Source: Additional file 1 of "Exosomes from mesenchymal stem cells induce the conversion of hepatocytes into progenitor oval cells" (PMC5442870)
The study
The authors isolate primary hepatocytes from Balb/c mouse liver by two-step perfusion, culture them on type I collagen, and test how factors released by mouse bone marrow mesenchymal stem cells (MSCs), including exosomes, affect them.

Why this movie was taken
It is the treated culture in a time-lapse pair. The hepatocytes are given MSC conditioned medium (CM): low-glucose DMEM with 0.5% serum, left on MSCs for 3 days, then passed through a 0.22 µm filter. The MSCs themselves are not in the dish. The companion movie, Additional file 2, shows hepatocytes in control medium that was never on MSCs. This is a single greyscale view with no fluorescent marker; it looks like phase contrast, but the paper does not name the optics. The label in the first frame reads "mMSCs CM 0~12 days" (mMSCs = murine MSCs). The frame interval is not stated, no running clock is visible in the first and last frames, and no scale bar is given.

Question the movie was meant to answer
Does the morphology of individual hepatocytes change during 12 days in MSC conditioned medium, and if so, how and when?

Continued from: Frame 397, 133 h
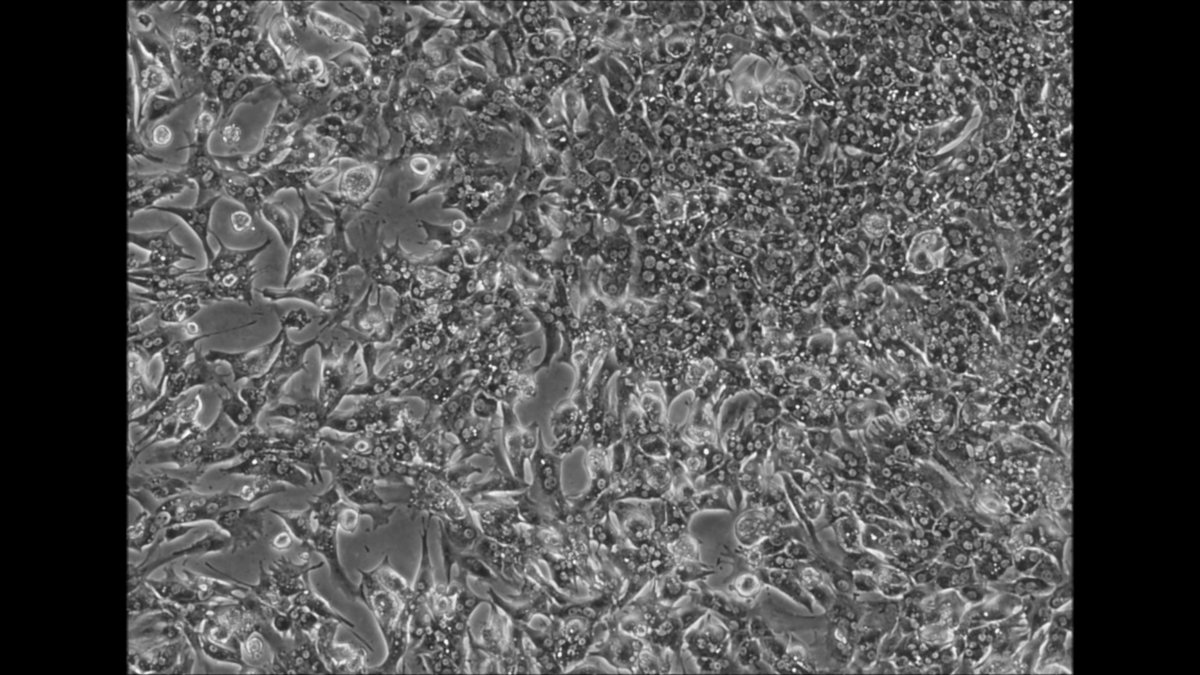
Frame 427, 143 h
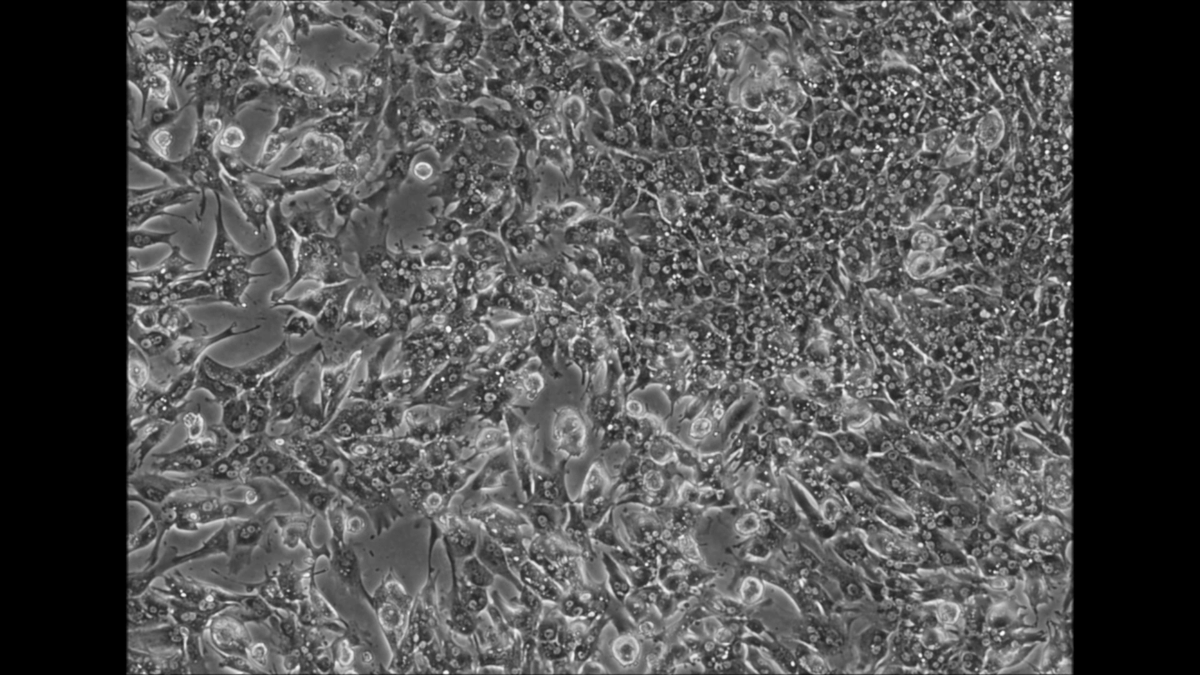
Individual hepatocytes on the less crowded side continue to contract into rounded bodies, leaving smooth gaps between neighbours. Beside the central gap, one granular cell draws in from about 138 h and stands as a bright-rimmed, rough-surfaced body within it by 143 h. Actomyosin tension is probably outpacing its adhesion to collagen, although dying cells can round up similarly. Another granular cell, in the upper part of this side, compacts by about 140 h, and a new gap opens near it from 136 h.

A rounded cell present through 141 h is no longer evident at 143 h, while its smooth surroundings persist, crossed by fine dark processes. Detachment would explain this and fits bare collagen better than a lamellipodium, but the cell may have moved.

Within the crowded side, one granular body becomes two adjacent rounded bodies by 141 h; division is possible, but two overlapping cells separating would look alike. Most neighbours stay compact, with bright borders more distinct, perhaps from edge tension or canaliculi.

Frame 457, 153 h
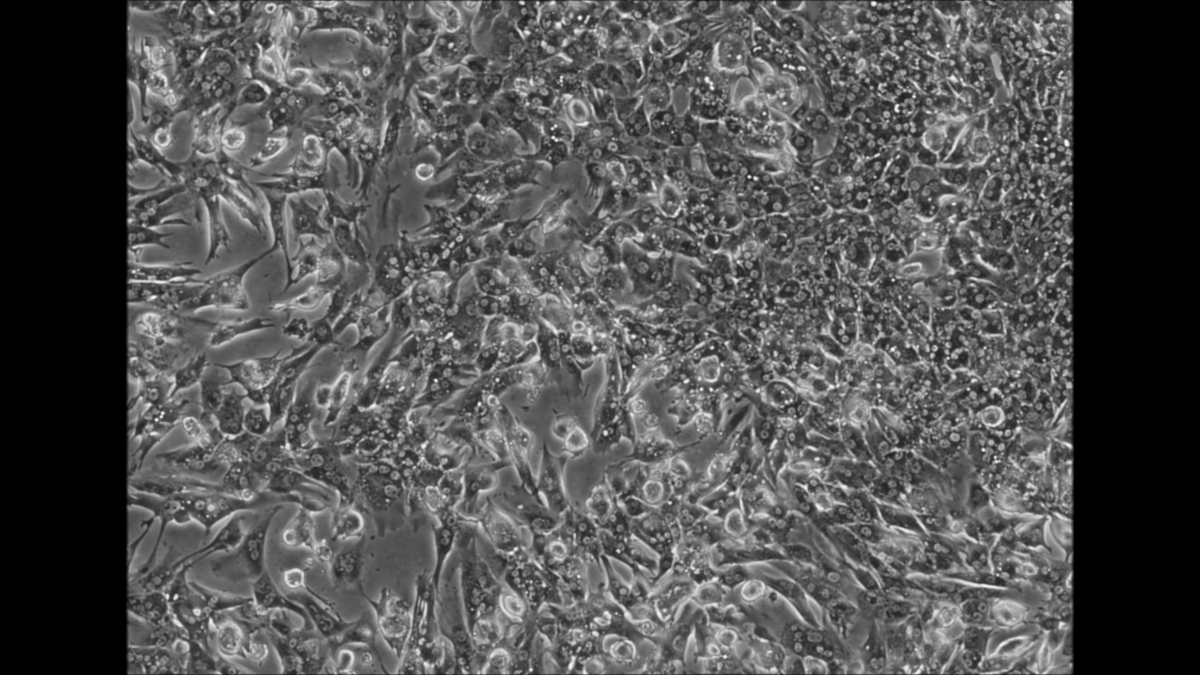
Hepatocyte contraction is widening some gaps, while elongated cells close others. In the central gap, the rough-surfaced hepatocyte mass becomes two-lobed by 145 h, and from 147 h two rounded bodies sit side by side there, the lower one smooth and bright-rimmed. They stay together to 153 h. The mass was already large and granular, so two overlapping cells coming apart as they contract is the simplest reading; a division between images about 2 h apart is possible, but neither body respreads as daughters usually do. From about 150 h the gap extends below them as a neighbour retracts, and the gap beside it also widens. Toward the lower corner of the less crowded side, a granular area gives way after 148 h to a smooth space holding several rounded cells.

The repair is just as local: smooth spaces lower in the layer, between centre and crowded side, are lost by about 148 h, and aligned spindle-shaped cells become more prominent nearby, probably by crawling in.

Within the crowded side, the paired rounded bodies lose their clear outlines by 153 h and a smooth patch lies there, so lasting daughter cells are not supported. Most neighbours remain packed, though small smooth patches are appearing among them.

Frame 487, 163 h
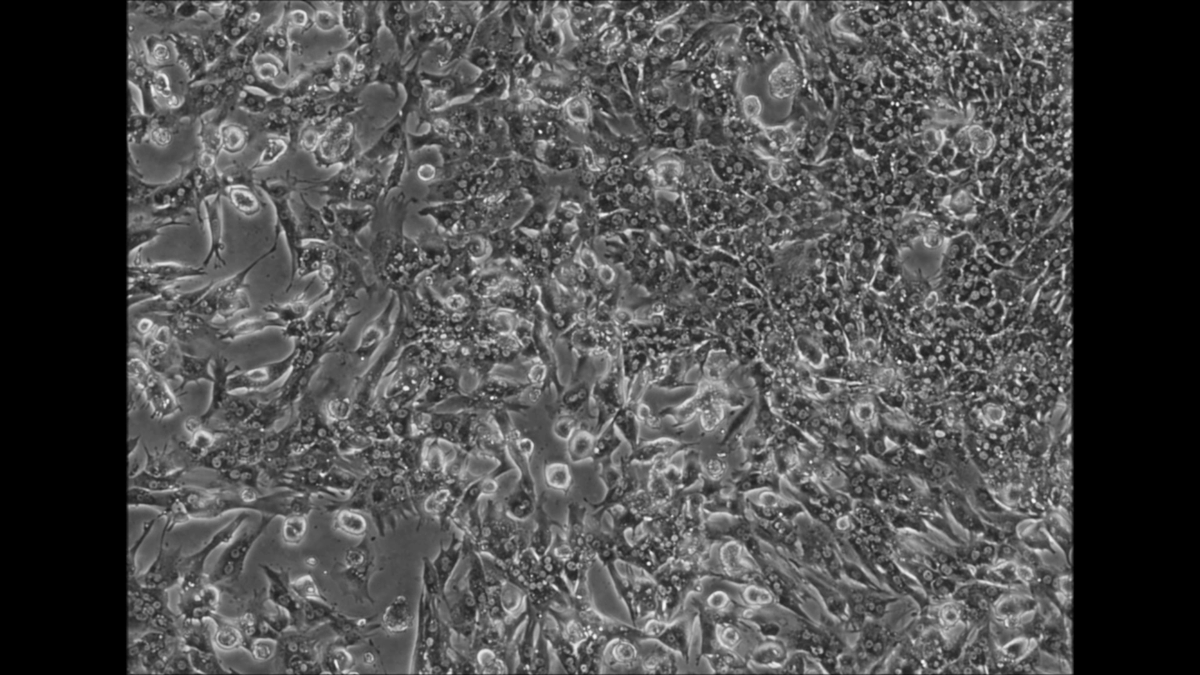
Hepatocyte contraction is now opening gaps inside the crowded side too, so dense packing delays this failure but does not prevent it. High on that side, a loose granular cluster condenses from about 158 h, and by 163 h a rough, compact body and a smaller round cell lie in a smooth clearing. A second clearing nearer the crowded edge is distinct from 156 h. Actomyosin pull is probably outrunning cell-cell and collagen adhesion, although cell death could start the same retraction.

Below the central pair, a granular cell draws in at about 160 h and is round and bright-rimmed by 163 h. The pair itself neither separates nor respreads over 10 h, so completed division is not supported. In the lower gap of the less crowded side, granular cover recedes, leaving one broad smooth area with several rounded cells still attached.

Elsewhere, the smooth space near the upper centre is largely lost by 156 h, probably through cells crawling in. The layer jumps abruptly at 155-156 h, so a recording gap may exaggerate that closure's speed.

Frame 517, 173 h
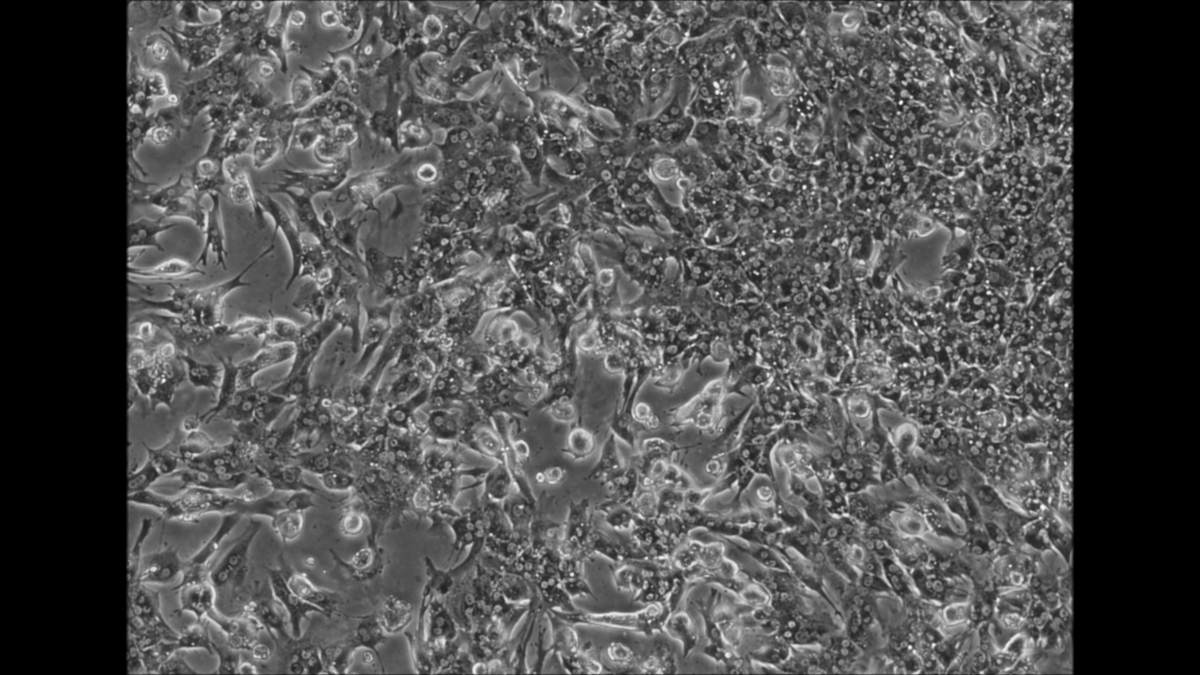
Hepatocyte retraction still outpaces repair around the central gaps, while other openings are being covered. The central gap opens upward, largely by 165-167 h, and stays open. The gap beside it also clears early, leaving a granular cell drawn into an angular strand by 170-172 h, probably because actomyosin pulls against its few remaining attachments. Rounded cells in the central gap are not static. One of the pair loses its bright rim at 165 h and is round again by 167 h. The lower rounded cell carries a bright bud at 165 h, is smooth by 167 h, and at 173 h is a shrunken body beside a small bright bead. A bud that disappeared once already points to blebbing by a living or dying cell, although death or shedding of a fragment cannot be excluded at 173 h.

Within the crowded side, the clearing near its outer edge widens after 168 h, and another opens at the border around two rounded cells. The high clearing instead narrows, so not every opening there is permanent. In the lower gap of the less crowded side, elongated and star-shaped cells occupy more of the space by 173 h, through crawling or respreading.

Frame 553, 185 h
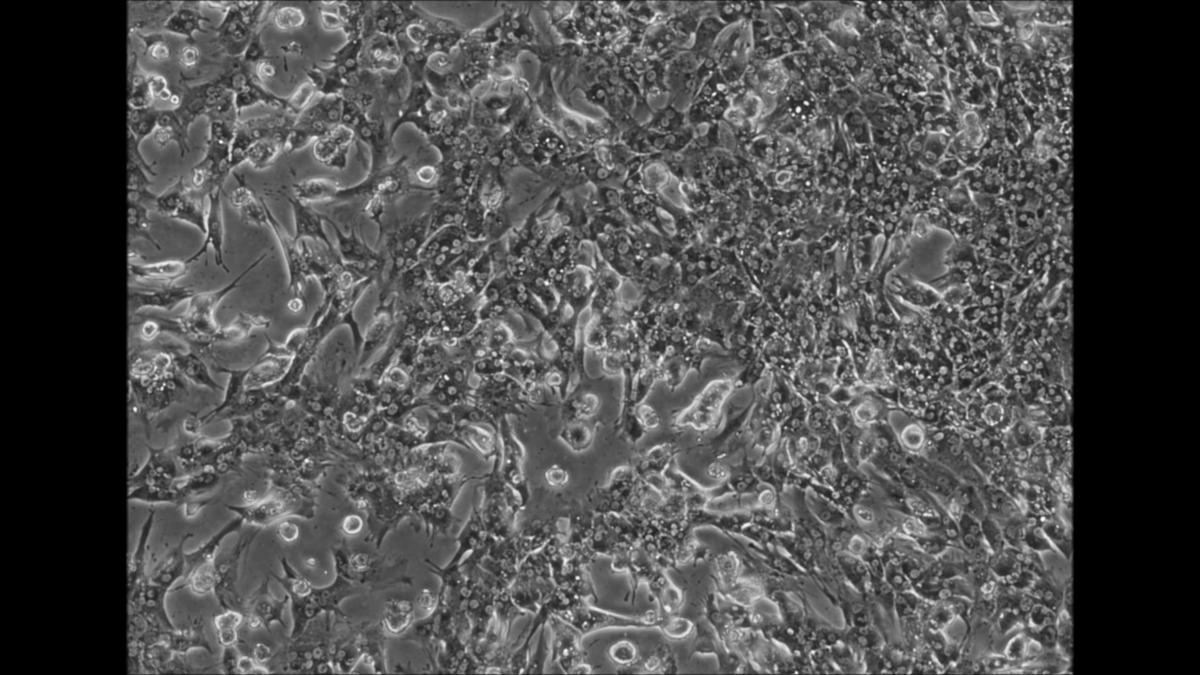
Hepatocyte retraction continues and now leaves compact islands within several gaps. Beside the central gap, the angular granular strand shortens into a smooth-rimmed, elongated body by 185 h, probably because remaining attachments gave way under actomyosin tension. High on the less crowded side, another granular group condenses, with a smooth clearing distinct around it by about 181 h. Nearby, a small rounded cell appears by 183 h beside a long, tapering border, perhaps from an elongated cell retracting. Smooth spaces also extend into the granular band above the lower gap from about 177 h.

In the central gap, the cell that stood beside a bright bead at 173 h is round and bright-rimmed again from 175 h and stays so to 185 h. It therefore did not break up; the bead was probably a bleb or a shed fragment.

Within the crowded side, the main clearing stays open while elongated cells line its lower edge, perhaps starting to cover it. A cell near the border becomes sharply round by about 179 h without visible division, yet most neighbours stay packed.

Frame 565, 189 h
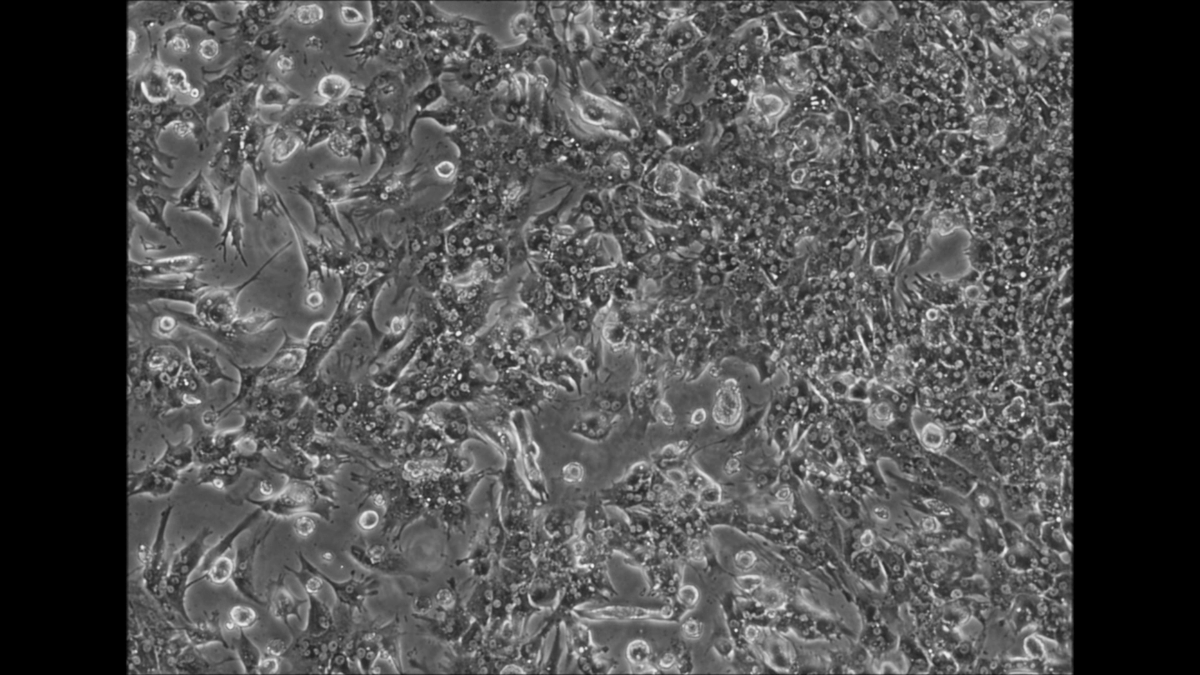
Some contracted cells are spreading again while others keep rounding, so retraction is not always a one-way path to death. In the central gap, the dark granular cell loses its bright rim by 187 h and lies flat and irregular by 189 h, probably because integrin adhesion and actin protrusion have regained the upper hand over actomyosin tension. High on the less crowded side, the condensed granular group also looks looser by 189 h, although its cells could have been replaced by neighbours. Broad open collagen on that side shrinks slightly over these hours, which fits a brief shift toward spreading.

Beside the central gap, the elongated body shortens by 187 h into an oval granular mass with a separate small, round body next to it. Overlapping cells coming apart, shedding of a fragment or division could each explain this. The strands between the two gaps are lost by 189 h, leaving a nearly continuous smooth space.

Branched and spindle-shaped cells become more distinct in the left-hand gaps and upper centre, while most of the crowded side stays packed. The images are about 2 h apart and the field moves at 189 h, so exact speeds are uncertain.

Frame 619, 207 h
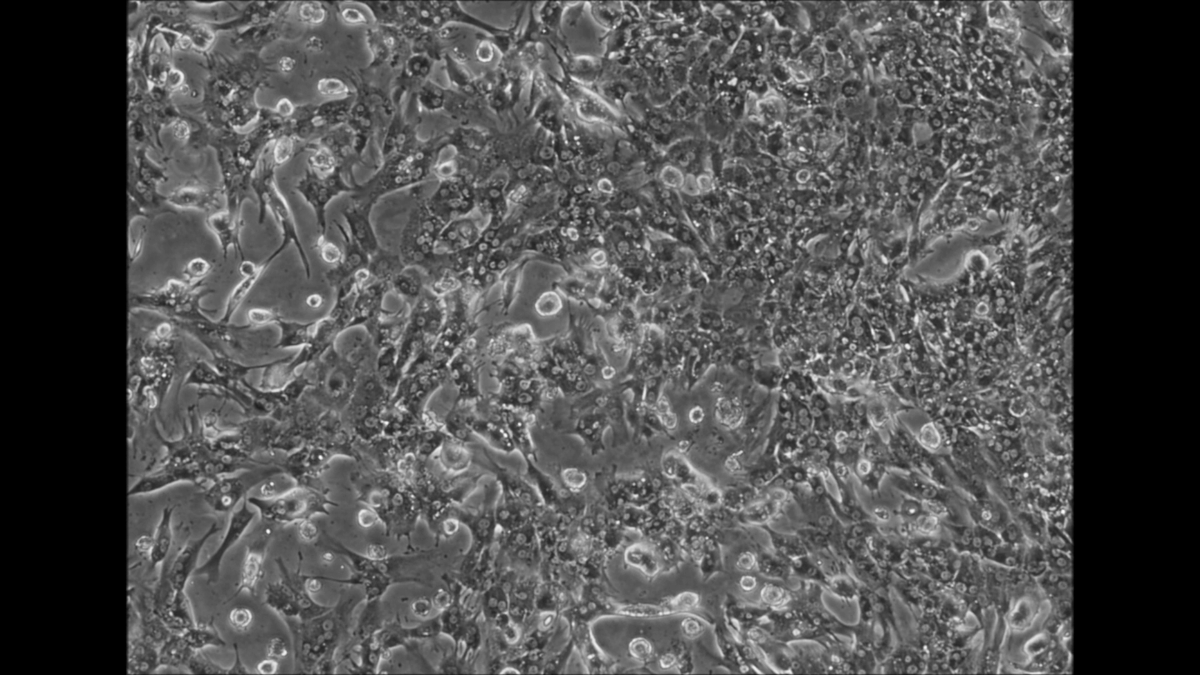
Hepatocyte contraction opens a new gap while other cells spread back over an older one, so adhesion and tension are still being balanced cell by cell. Above the central gap, a granular cell becomes bright-rimmed by 191-192 h. A smooth clearing surrounds it by 195 h and is much wider by 207 h, probably because actomyosin pulls this cell and its neighbours back from weakened contacts. In the left-hand gaps, bridging cells thin or withdraw by about 198 h, leaving long, tapering processes between broader smooth spaces.

In the central gap, the cell that flattened by 189 h stays spread, puts out pointed processes and lies broad and granular at 205-207 h, which strengthens the reading that rounding can reverse. The oval granular mass nearby instead loses much of its rim by 192 h but becomes more compact, not wider, so it has not respread. Thin strands and granular cover narrow the gap. A small round cell in the left-hand gaps stays round for all 18 h, which argues against mitosis.

The main clearing within the crowded side holds its shape to 204 h, then by 207 h is elongated, with a rounded body at its edge and streaked cells around it. Most neighbours stay packed.

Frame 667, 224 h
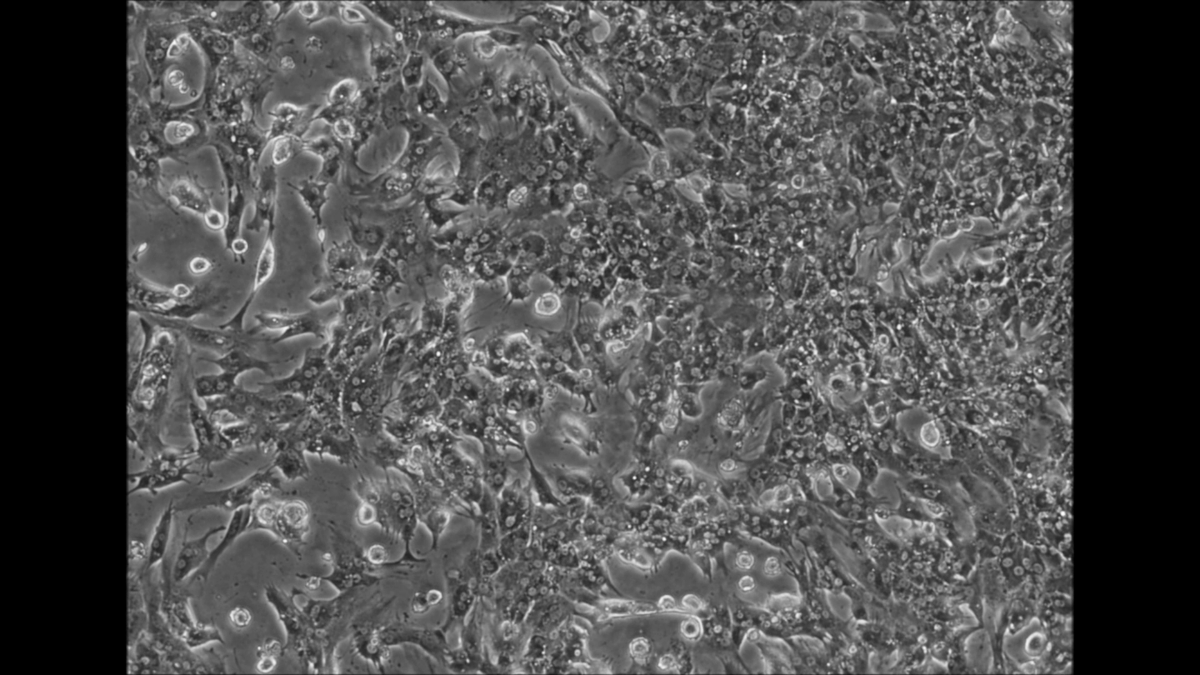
Hepatocyte contraction and repair are nearly balanced across the less crowded side, although retraction continues at many sites. In the lower gap, a branched, flattened cell loses its spread shape around 213 h, is a bright, irregular body by 215-218 h, and lies among rounded bodies by 224 h. Actomyosin tension probably exceeds its adhesion. Because another rounded cell was already alongside, the cluster is not evidence of division. Near the upper centre, a long smooth strip opens from about 215 h, and a clearing widens around the paired round cells lower down.

Repair continues alongside this. Cells spread across the central gap, where a low, elongated cell lies by 219-224 h and two small round cells seen at 215 h are no longer evident. Granular cells with radial fringes extend into the lower gap, and smooth, streaked cells crowd the main clearing within the dense side, which is narrower by 224 h.

The cell that rounded above the central gap stays round, which weighs against mitosis. The small round cell followed in the left-hand gaps is last round at about 219-221 h, is a low, dim patch at 222 h and is gone by 224 h. It may have flattened or detached; the branched cell that bridges this gap was already there.

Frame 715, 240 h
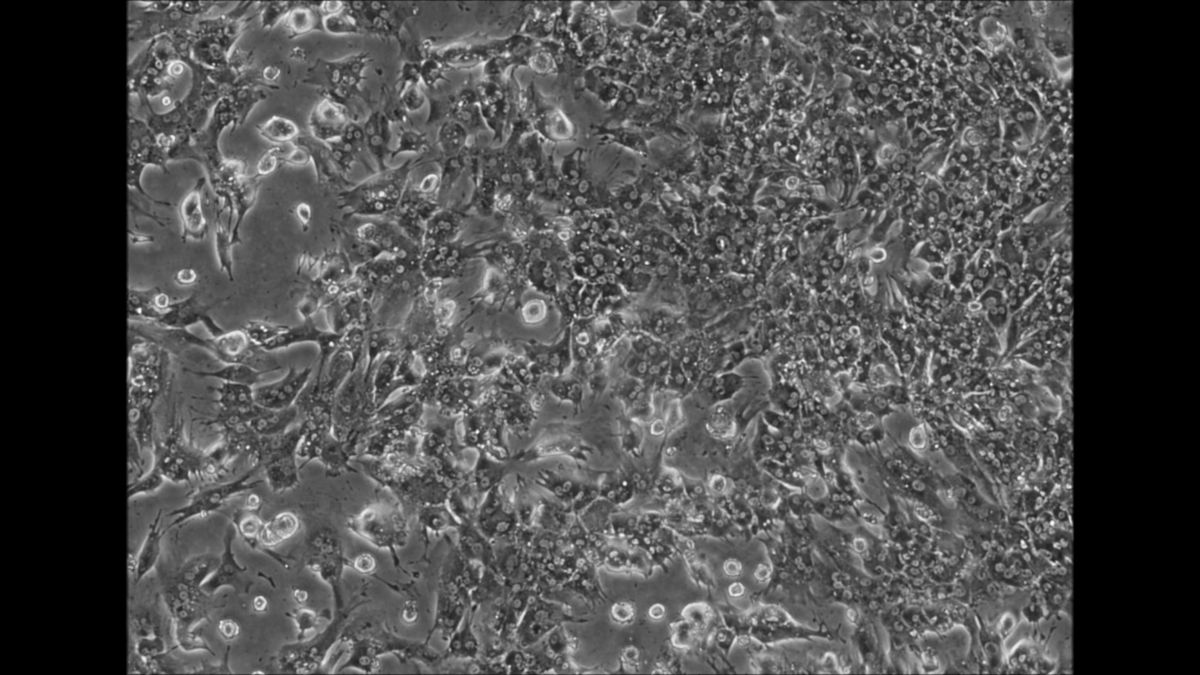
Hepatocyte and spindle-cell retraction is merging neighbouring gaps, while the crowded side closes its largest clearing. In the left-hand gaps, the elongated cell bridging two spaces draws its body upward, thins to a fine strand by 232-237 h and loses that last attachment by 238 h, leaving one broad opening. A branched cell at the edge of this opening separates from the granular border, narrows, and is probably the small, pear-shaped cell isolated there at 240 h. This order suggests that losing neighbours and attachments precedes rounding. In the lower-centre gap, a second bridge draws into lobed bodies by 237 h, probably under actomyosin tension, and no longer divides the space at 240 h. The field moves at 240 h and changes more than usual, so that last step may look faster than it was.

Streaked cells replace the dense-side clearing, converging around a rounded body. The upper-centre strip loses its long shape by 229 h, but a smooth patch around a bright, rounded cell opens there from about 228-232 h. Repair therefore remains active at day 10, probably through crawling or respreading, yet it is outpaced on the less crowded side.

